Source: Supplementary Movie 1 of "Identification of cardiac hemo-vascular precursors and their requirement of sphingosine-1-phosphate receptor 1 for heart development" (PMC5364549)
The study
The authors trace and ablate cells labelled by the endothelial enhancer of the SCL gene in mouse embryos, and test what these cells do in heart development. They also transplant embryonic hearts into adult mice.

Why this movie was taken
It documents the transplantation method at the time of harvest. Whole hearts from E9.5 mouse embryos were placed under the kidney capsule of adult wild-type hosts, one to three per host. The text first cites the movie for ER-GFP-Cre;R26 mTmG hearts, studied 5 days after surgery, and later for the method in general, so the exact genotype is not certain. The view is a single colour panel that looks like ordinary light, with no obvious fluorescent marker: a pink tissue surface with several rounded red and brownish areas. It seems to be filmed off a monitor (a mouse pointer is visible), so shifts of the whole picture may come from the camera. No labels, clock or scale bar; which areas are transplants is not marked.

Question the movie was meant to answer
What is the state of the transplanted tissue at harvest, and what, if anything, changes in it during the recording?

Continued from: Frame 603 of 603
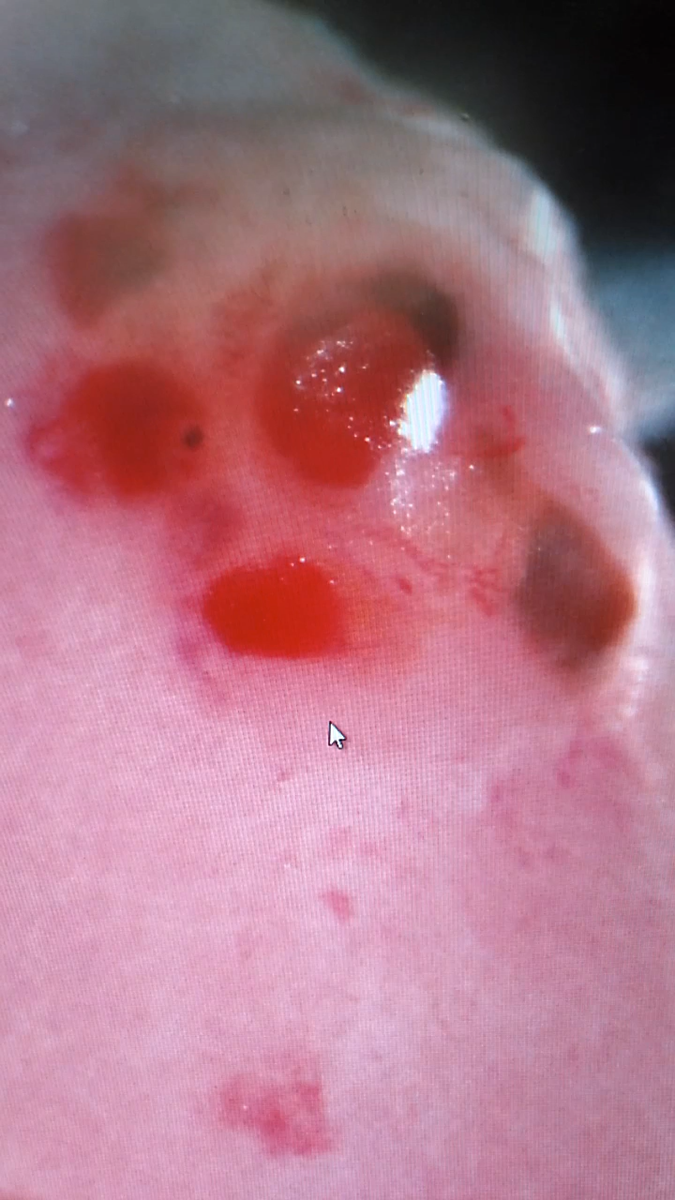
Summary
The host kidney supports the grafts: its capsule holds embryonic hearts against vascular cortex, which can nourish them by diffusion and, in other subcapsular heart grafts, through ingrowing host vessels (PMC3285614). Embryonic cardiomyocytes generate their own rhythm, so a surviving graft can beat without nerves. At harvest (frame 1), one pole of the kidney carries several blood-rich and brownish swellings with fine blood-filled streaks between them.

Graft tissue beats nine times, peaking near frames 17, 77, 141, 209, 279, 347, 413, 477 and 545. Each beat pulls quickly, over about 6 frames, relaxes over about 12, and is followed by a long rest. The vivid swelling nearest the pointer is drawn toward the kidney margin, its far edge moves inward and its outline shrinks by about 2 to 4%, then it recovers fully. Frame 141 catches a peak; frames 1, 65, 293, 369, 445, 521, 597 and 603 fall in rest, and frame 217 at the end of relaxation. Blood neither spreads nor drains throughout. No clock gives real times.

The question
The movie largely answers. The tissue at harvest is blood-rich, confined and free of visible active bleeding, and what changes is a regular, fully reversible contraction about every 66 frames, with no progressive slowing. The pointer does not take part, so the camera is not the cause. Movement converges on the pale, domed tissue between the vivid swelling and the brownish one at the kidney margin, and the cortex beyond it moves slightly inward too. Shortening myocardium under the capsule is by far the likeliest cause, so some graft muscle was very probably alive. A host pulse or breath should instead push outward or shift the whole kidney.

The rate in real time is unknown. If the video plays at an ordinary 25 to 30 frames per second, it would be about 23 to 27 beats per minute, slower than the roughly 110 of E9.5 hearts measured in warm cultured embryos (PMC3229565) or the roughly 70 of older fetal heart grafts (PMC3285614). Cooling or poor oxygen supply at harvest might explain that. The frames do not show how many swellings are hearts, whether host vessels perfuse them, or what SCL-enhancer-labelled cells do.

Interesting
First, the tissue that contracts may not be the most striking one. The pull centres on pale tissue, which darkens slightly along its edge at each beat, while the vivid swelling shifts and narrows and the large glistening one follows weakly at the same moment. The pale tissue could be the beating heart, with the vivid swelling a blood-filled chamber of it or blood pooled beside it. I am moderately confident of the source and unsure of the chamber. Calcium imaging with the donor reporter, then troponin-stained sections, would separate these.

Second, no second rhythm can be seen in the other swellings, although one to three hearts were implanted per host. Any others could be silent, deeper, beating too weakly to see, or fused with the first. The brownish swellings may hold older clot, haemoglobin breakdown products or deeper blood. My confidence is low. Iron and cardiac troponin staining of each swelling would test this.

Third, fine branching streaks lie between the large swelling and the brownish one near the kidney margin, and they are tugged with every beat. They look like small vessels and could connect host and graft, but leaked blood is possible. I am moderately confident that they are vessels and unsure that they connect. Lectin injected into the host circulation, followed by sections stained for donor and host endothelium, would show this.

